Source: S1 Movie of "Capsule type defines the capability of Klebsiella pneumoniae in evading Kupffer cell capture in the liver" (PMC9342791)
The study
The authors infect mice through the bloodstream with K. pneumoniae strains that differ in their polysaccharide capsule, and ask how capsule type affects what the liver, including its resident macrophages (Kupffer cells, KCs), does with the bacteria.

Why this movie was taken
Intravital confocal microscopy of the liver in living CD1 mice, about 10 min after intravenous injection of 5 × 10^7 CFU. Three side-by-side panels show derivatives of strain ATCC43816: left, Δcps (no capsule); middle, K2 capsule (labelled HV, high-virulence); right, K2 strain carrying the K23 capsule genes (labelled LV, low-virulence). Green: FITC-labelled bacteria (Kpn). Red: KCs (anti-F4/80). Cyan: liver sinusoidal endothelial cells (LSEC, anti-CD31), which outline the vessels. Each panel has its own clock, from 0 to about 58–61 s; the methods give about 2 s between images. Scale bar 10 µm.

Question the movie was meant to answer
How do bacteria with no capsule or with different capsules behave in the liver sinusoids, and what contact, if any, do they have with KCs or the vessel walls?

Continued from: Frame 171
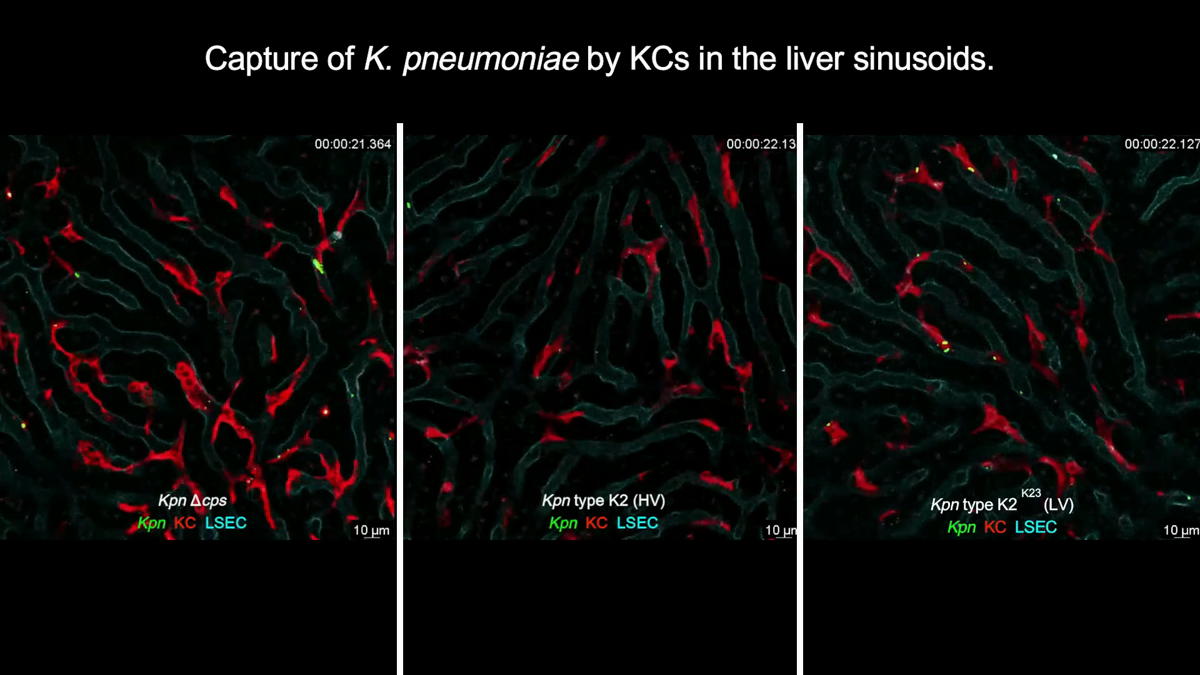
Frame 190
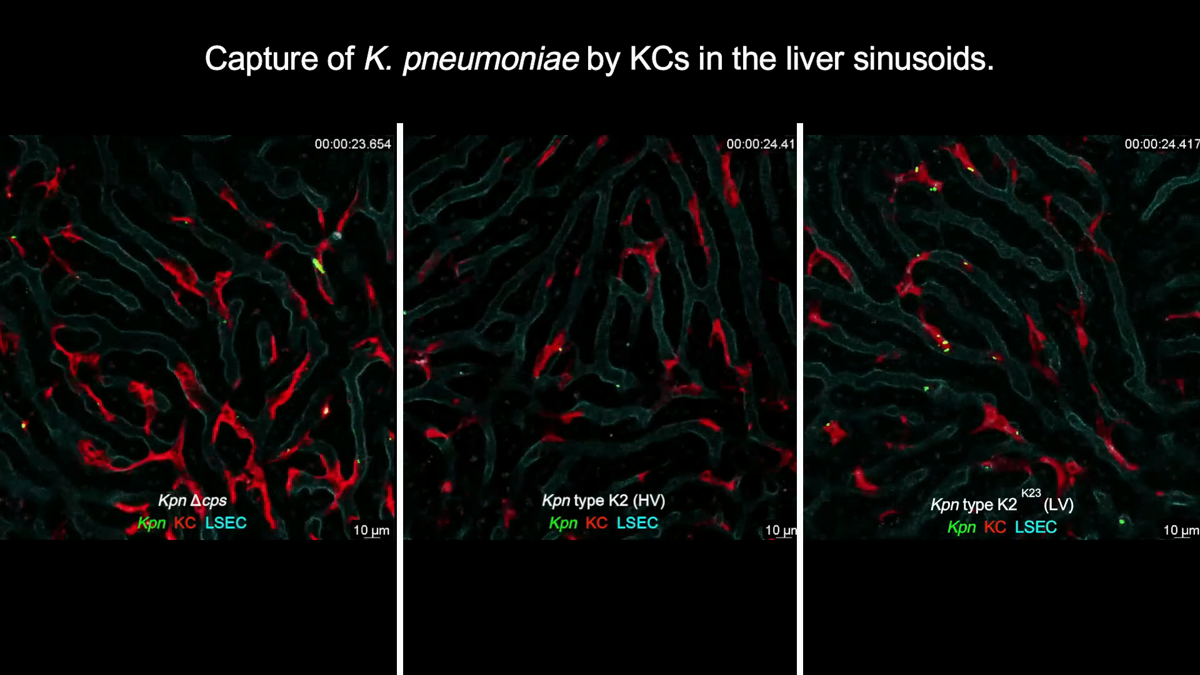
Kupffer cells in the K23 and Δcps livers still hold most of their bound bacteria, and another Δcps bacterium has probably just been caught. It appears at the end of a short Kupffer cell process near the field edge at 22.9 s and keeps its place at 23.7 s. The bacterium at the tip of another process stays through 22.9 s, then is no longer clearly visible at 23.7 s, when the process also looks thinner, so loss of focus is likelier than release. The signal just beyond a third Kupffer cell's tip is back from 22.9 s, in the place where it has come and gone with F4/80 since 9.2 s. The large FITC-bright body remains attached.

In the K23 liver, the small cluster stays fixed, and FITC signal now lies beside a Kupffer cell already carrying bacteria, a possible new contact. Elsewhere, free bacteria still change position.

Most K2 bacteria also keep turning over. The signal at one Kupffer cell edge is bright again from 23.7 s, in the same place as since 8.4 s, which supports a retained K2 bacterium moving through focus rather than a fresh contact.

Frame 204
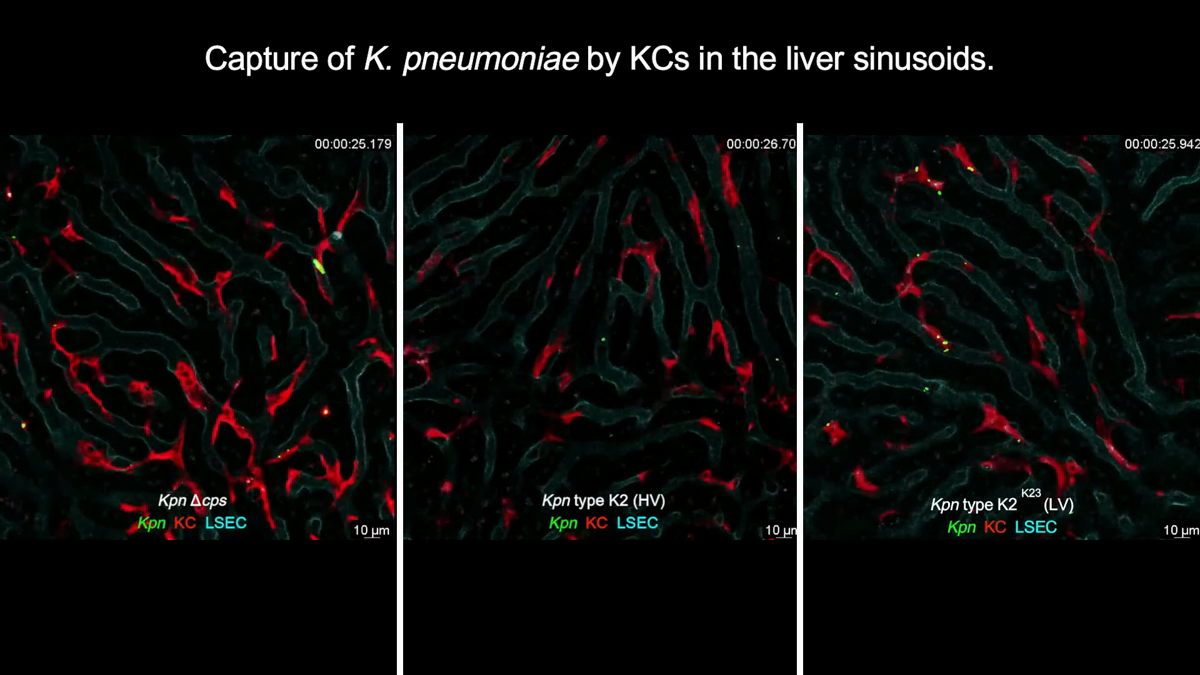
Kupffer cells in the Δcps liver keep bacteria while the tissue moves through focus. One process is clearly in view again at 25.2 s with FITC specks along it, and the unlabelled gaps in another Kupffer cell return from 24.4 s. The signal beyond a third cell's tip fades at 25.2 s as the F4/80 beside it fades. The process with a bacterium at its tip is still dim, with only faint signal there, so its fate is not visible yet. The bacterium that arrived at a short process at 22.9 s has stayed, and the large body remains attached.

In the K23 liver, the small cluster stays bound. Another bacterium, first seen about 7 µm away at 23.7 s, has stopped by 24.4 s in a sinusoid away from any bright Kupffer cell and keeps its place. A faint F4/80 patch was there before it arrived, so a thin or out-of-focus macrophage process probably holds it. Another bacterium elsewhere disappears.

Free K2 bacteria keep changing position. The signal at a Kupffer cell edge dims at 25.9 s together with the F4/80 beneath it, so loss of focus explains this better than release.

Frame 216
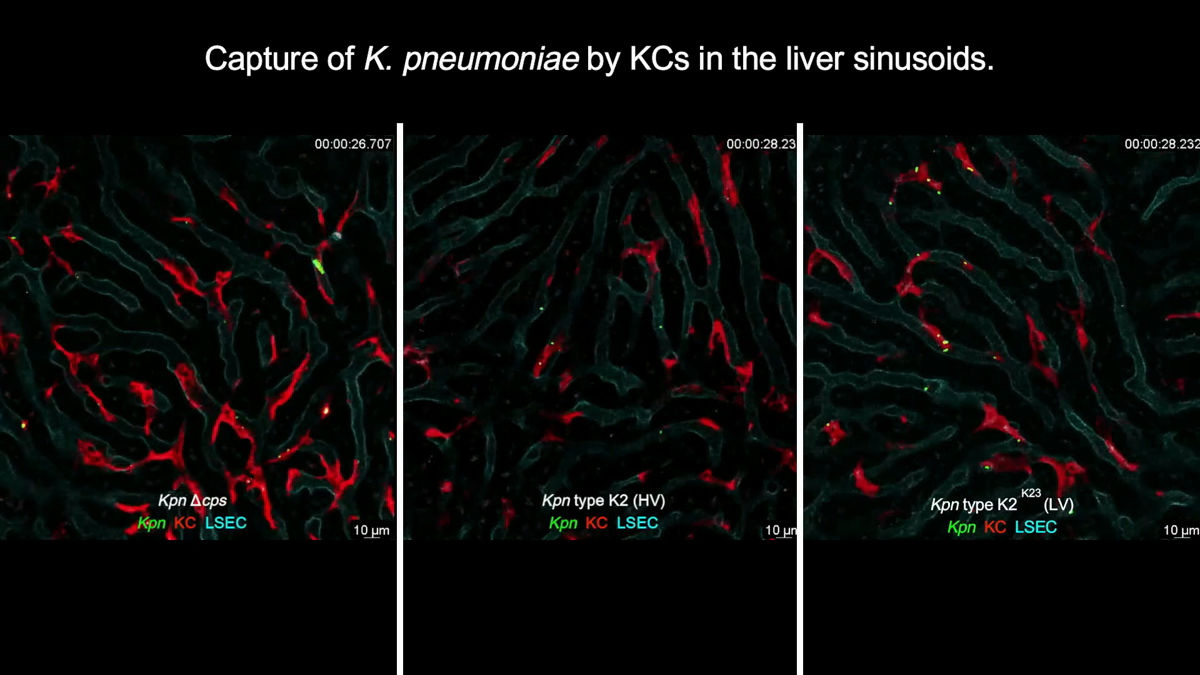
Kupffer cells in the K23 and Δcps livers keep their bound bacteria, and K23 bacteria continue to reach them. In the K23 liver, the small cluster stays fixed while FITC specks change around the Kupffer cell that already carries bacteria. New signals also overlap other F4/80-positive sites, but these must persist to count as capture. The bacterium in a sinusoid has not moved for nearly 4 s, so it is tethered rather than passing, probably by the faint F4/80-positive process at that place.

In the Δcps liver, the bacterium at the end of a thin Kupffer cell process is back in its place at 25.9 s, then fades at 26.7 s as the process itself dims, so it was probably never released and tissue motion hides both. The large body and the specks along another process remain.

Free K2 bacteria still turn over. By 28.2 s, two lie on the Kupffer cell whose edge signal dimmed earlier, at new places on its body, so these are fresh contacts that have yet to be tested.

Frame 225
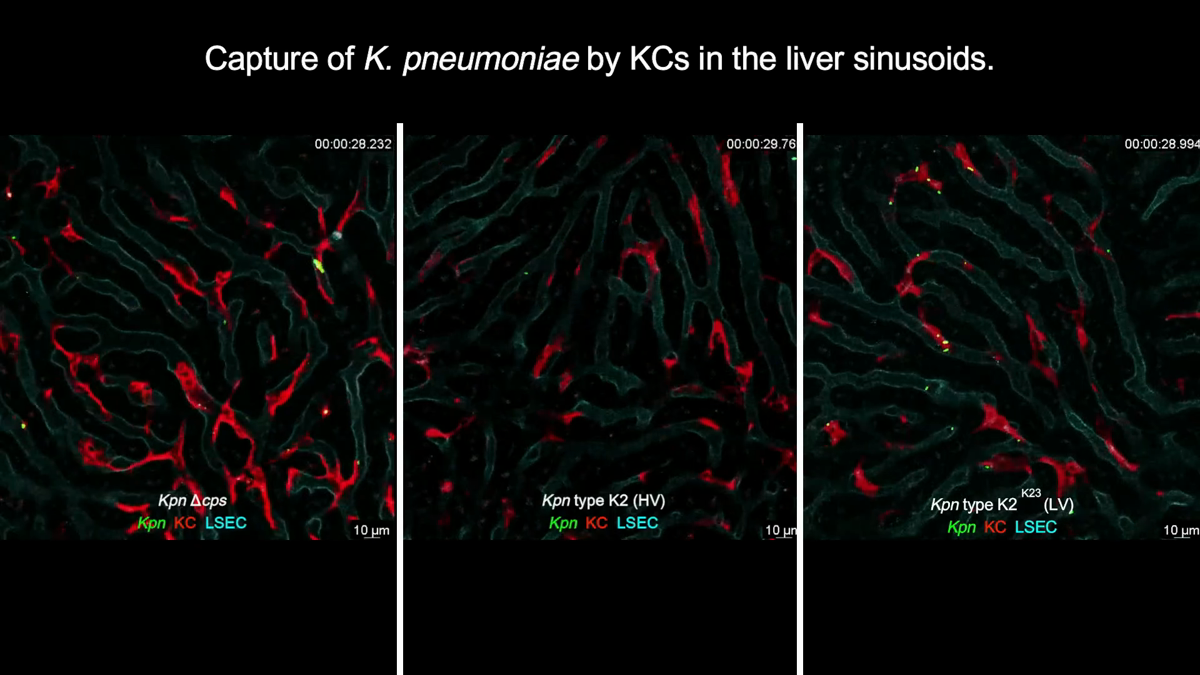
The K2 liver's Kupffer cell does not keep the two bacteria that touched its body. Those on it at 28.2 s are gone by 29.0 s while most of the cell is still in view. Loss of focus is therefore a weaker explanation than before, though the tissue has shifted slightly. Few K2 bacteria remain visible now, and those are at new positions, as expected for blood-borne cells that touch macrophages but bind weakly.

In the K23 liver, the small cluster and several FITC signals on other Kupffer cells hold their places. The bacterium tethered in a sinusoid beside faint F4/80 signal also stays put, while a new one appears beside another Kupffer cell, too recent to call captured.

In the Δcps liver, the large body remains attached. A bacterium in a sinusoid at 27.5 s is gone by 28.2 s, and it is not the one seen just beyond a Kupffer cell tip, which has come and gone at that place since 9.2 s as the tip moves through focus. The process carrying several specks dims along with some of them, so they have probably left focus rather than detached.

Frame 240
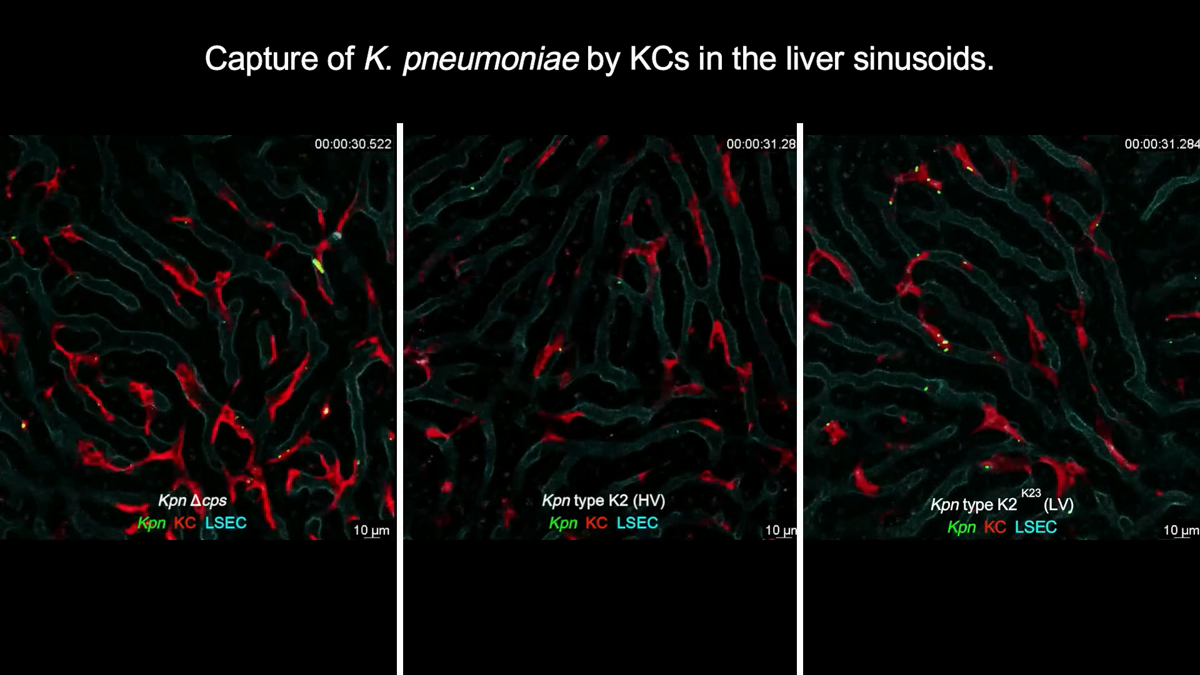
Kupffer cells in the Δcps liver still hold the bacteria along the process that dimmed earlier: its specks are clear again from about 29 s, which supports loss of focus rather than detachment. The large FITC-bright body also stays attached. Signal appears at another Kupffer cell tip at 29.0 s but is no longer evident at 30.5 s, and a speck at the end of a thin process brightens, then fades as that process dims. Both occupy places where they have been seen before with F4/80 in focus, so tissue motion probably explains both. The signal just beyond a third Kupffer cell tip fades at 29.0 s with that tip and is faintly back by 30.5 s.

In the K23 liver, the cluster and several other Kupffer cell-bound signals stay put. The bacterium in a sinusoid also remains beside its faint F4/80 patch, so its tether withstands flow for several seconds.

Free K2 bacteria again occupy new positions. The signal beside a Kupffer cell is the one at its edge, bright again in its old place as the F4/80 there sharpens, which favours retention over a new contact.

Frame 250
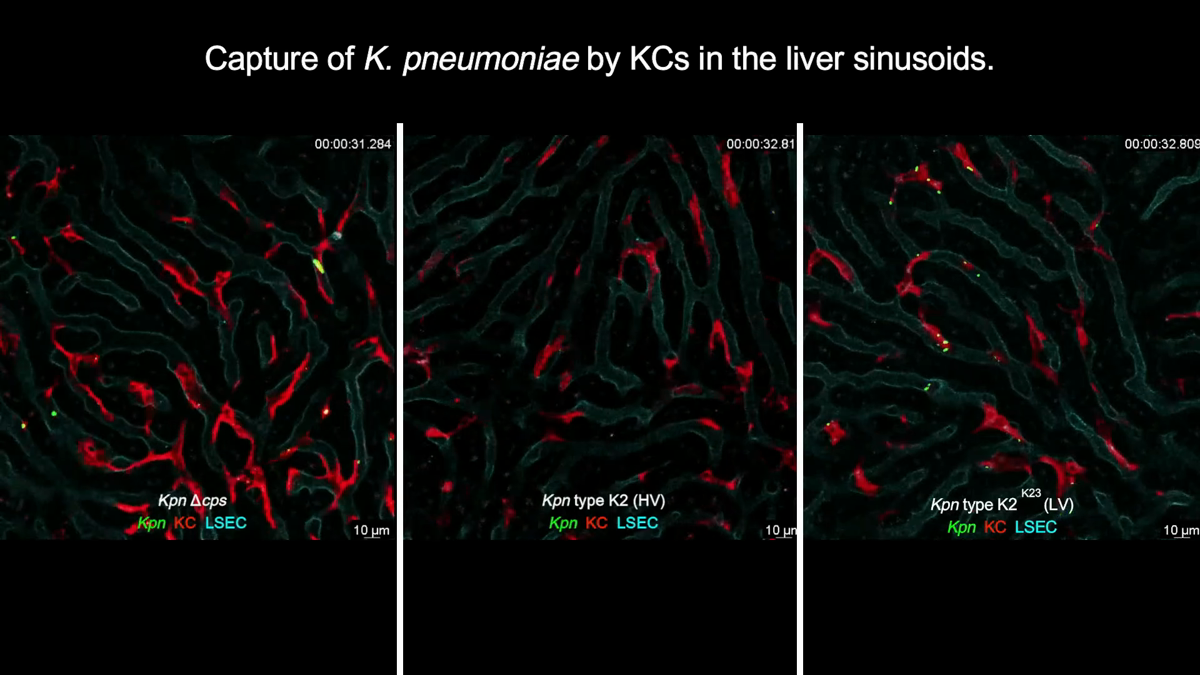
One Kupffer cell in the K2 liver probably retains a bacterium while others pass. The signal at that cell's edge is bright at 31.3 and 32.1 s and dims at 32.8 s as the F4/80 beneath it dims, the same coupling seen each time it has faded, so a focus shift is likelier than release. At 32.1 s a bacterium also overlaps a second macrophage's process, and others lie in or near sinusoids. By 32.8 s these have gone, as expected for brief contact or passage.

In the K23 liver, the cluster and most other Kupffer cell-bound signals stay put, and there are many more of them than in the K2 liver. The bacterium tethered in a sinusoid also remains, and its signal now looks double, perhaps because a second is passing or has lodged beside it. A new bacterium lies near another Kupffer cell, while a different one seen briefly in a sinusoid is gone.

In the Δcps liver, the large body stays attached and a bacterium newly appears away from any obvious Kupffer cell. Whether it is bound or passing is not yet clear.

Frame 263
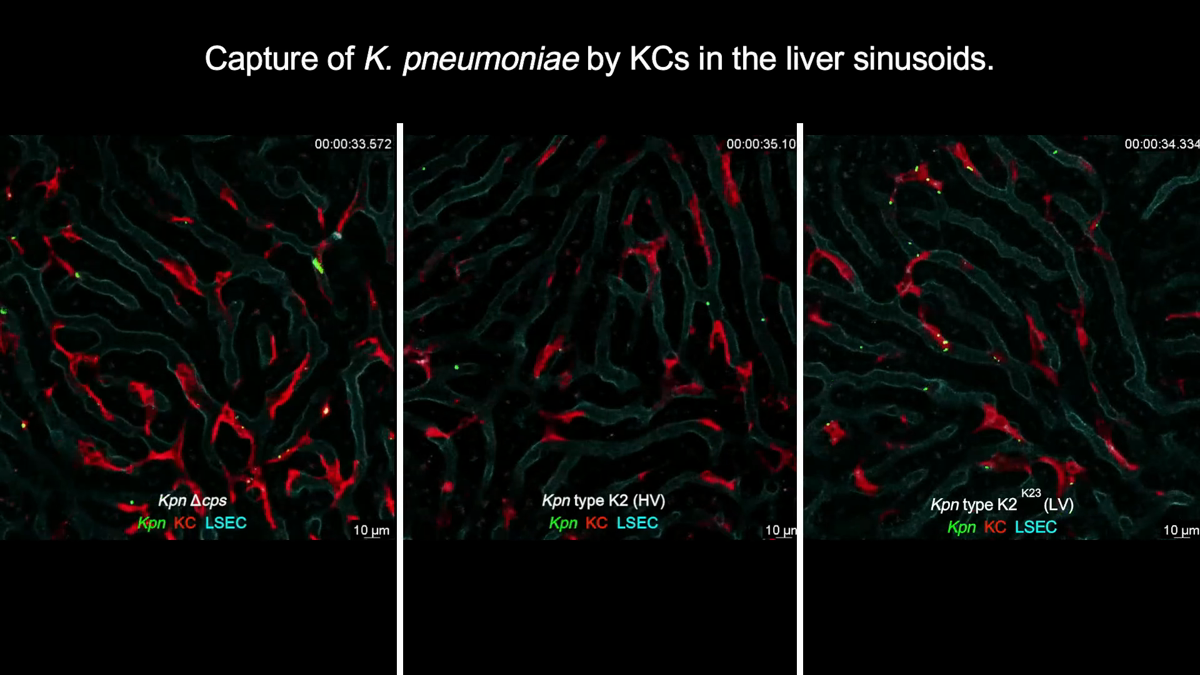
In the Δcps liver, a slowly travelling bacterium can now be followed between images. The one seen away from any obvious Kupffer cell at 31.3 s moves along one sinusoid in steps of about 31, 24 and 17 µm, slowing from roughly 40 to 20 µm/s, until it reaches the field edge at 33.6 s; slow flow or rolling along the wall could explain this. A second bacterium creeps about 6 µm per image low in the field. A signal at the end of a Kupffer cell process from 32.8 to 33.6 s is the bacterium seen there since 18.3 s, back in focus. The large body stays attached.

In the K23 liver, the cluster and the bacterium in a sinusoid remain bound, but the latter looks single again, so its supposed partner did not stay or left focus.

K2 bacteria occupy new positions at 35.1 s, mostly away from Kupffer cells, amid some tissue motion. A rounded body about 7 µm across moves some 45 µm along a sinusoid of this liver between 33.6 and 34.3 s and is then gone, so blood there flows at about 60 µm/s or more. Its signal differs from CD31; it is probably a leukocyte, perhaps carrying the neutrophil label used in a companion movie.

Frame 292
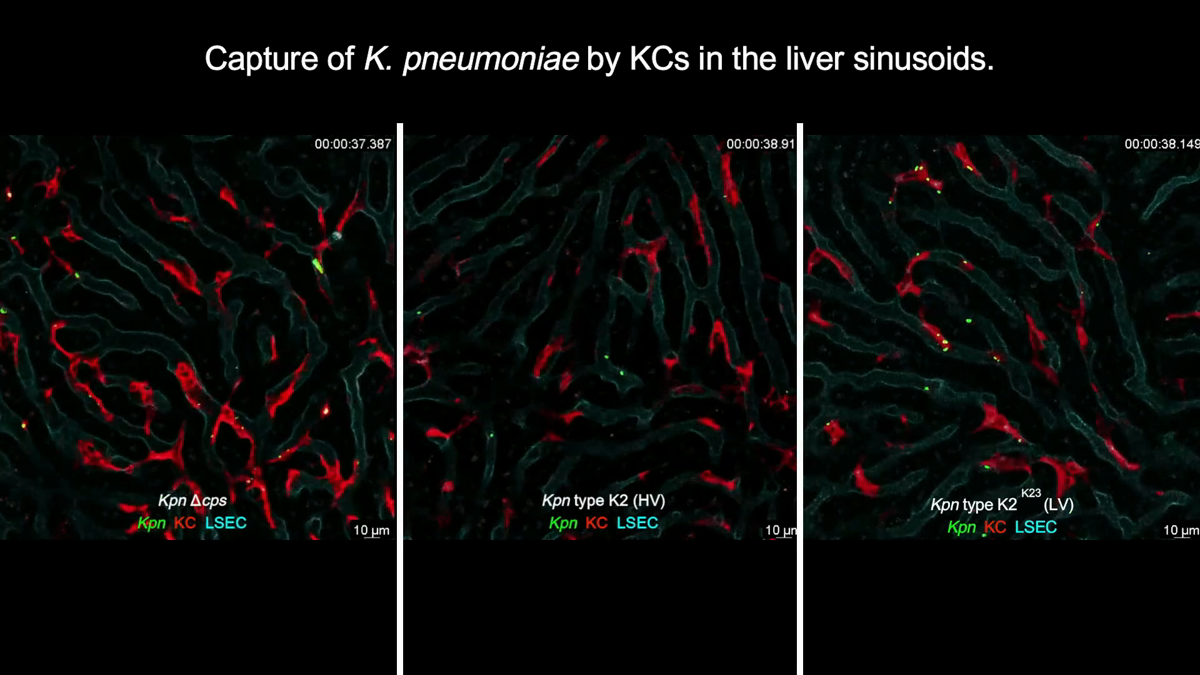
Kupffer cells in the Δcps liver have probably kept hold of the bacterium at the end of a process throughout. It is lost from view after 33.6 s as that process thins, then both reappear in the same place at 37.4 s, which favours movement through focus over release. The bacterium that travelled to the field edge, slowing as it went, fades there after 33.6 s but by 37.4 s is bright in the place where it arrived, so it has probably been caught. The second, creeping bacterium jumps about 37 µm by 34.3 s and is then gone, so its slow phase ended in release back into the flow. The large FITC-bright body stays attached, although its overlap with F4/80 shifts with focus.

In the K23 liver, the cluster and the tethered bacterium in a sinusoid remain, as does the bacterium beside a lower Kupffer cell. A new one lies in the lumen.

K2 bacteria have left their 35.1 s positions. One seems to linger near one sinusoidal site from about 37.4 s, away from any obvious Kupffer cell, perhaps slowed there without macrophage capture.

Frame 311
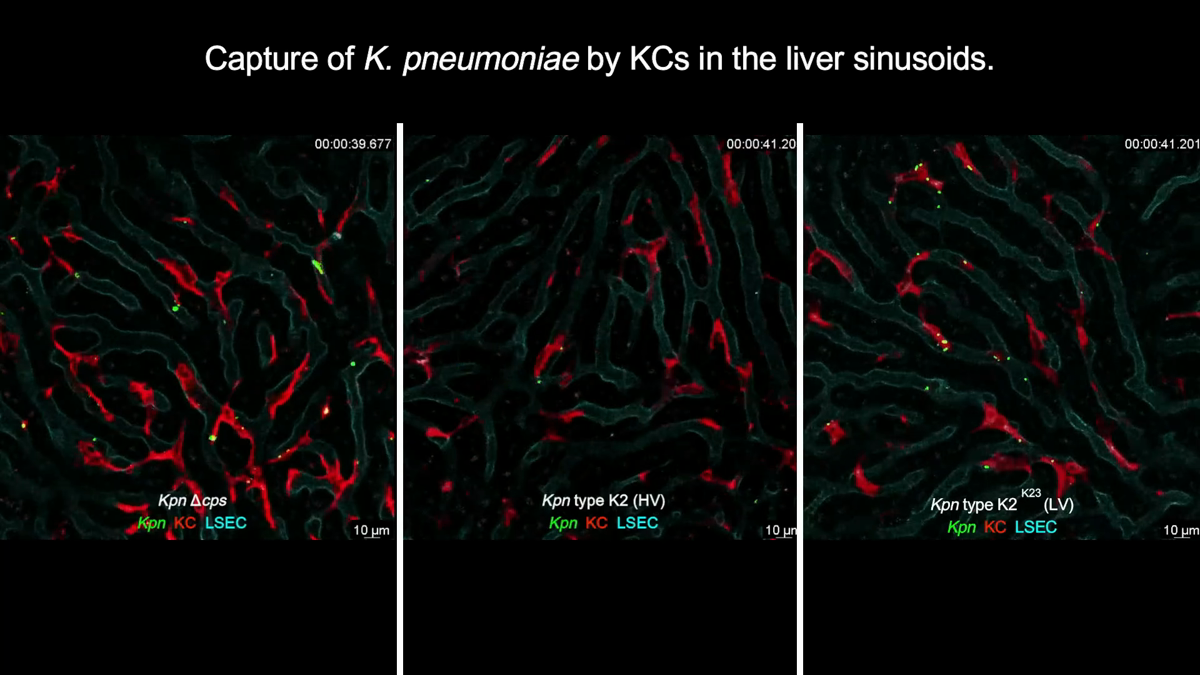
Δcps bacteria are still reaching Kupffer cells. By 39.7 s several bright ones have appeared, one just beyond a Kupffer cell and another against the edge of a macrophage low in the field, both too recent to call captured. Another, first seen near a field-edge Kupffer cell at 38.9 s, has moved only about 6 µm by 39.7 s, so flow is not carrying it freely; slow rolling or weak adhesion is likely. The bacterium at the end of a process dims at 38.9 s but keeps its place, and the large body stays attached.

In the K23 liver, the cluster and the tethered bacterium remain. The lumen bacterium moves about 5 µm, then about 15 µm in successive images after 38.1 s and is gone by 40.4 s, so slow flow or weak wall contact delays some bacteria without retaining them. A new one lies beside another already-held bacterium.

The K2 bacterium that lingered in a sinusoid has also left. At 41.2 s the signal at a Kupffer cell edge is bright again in its old place, and another bacterium lies nearby, too new to judge.

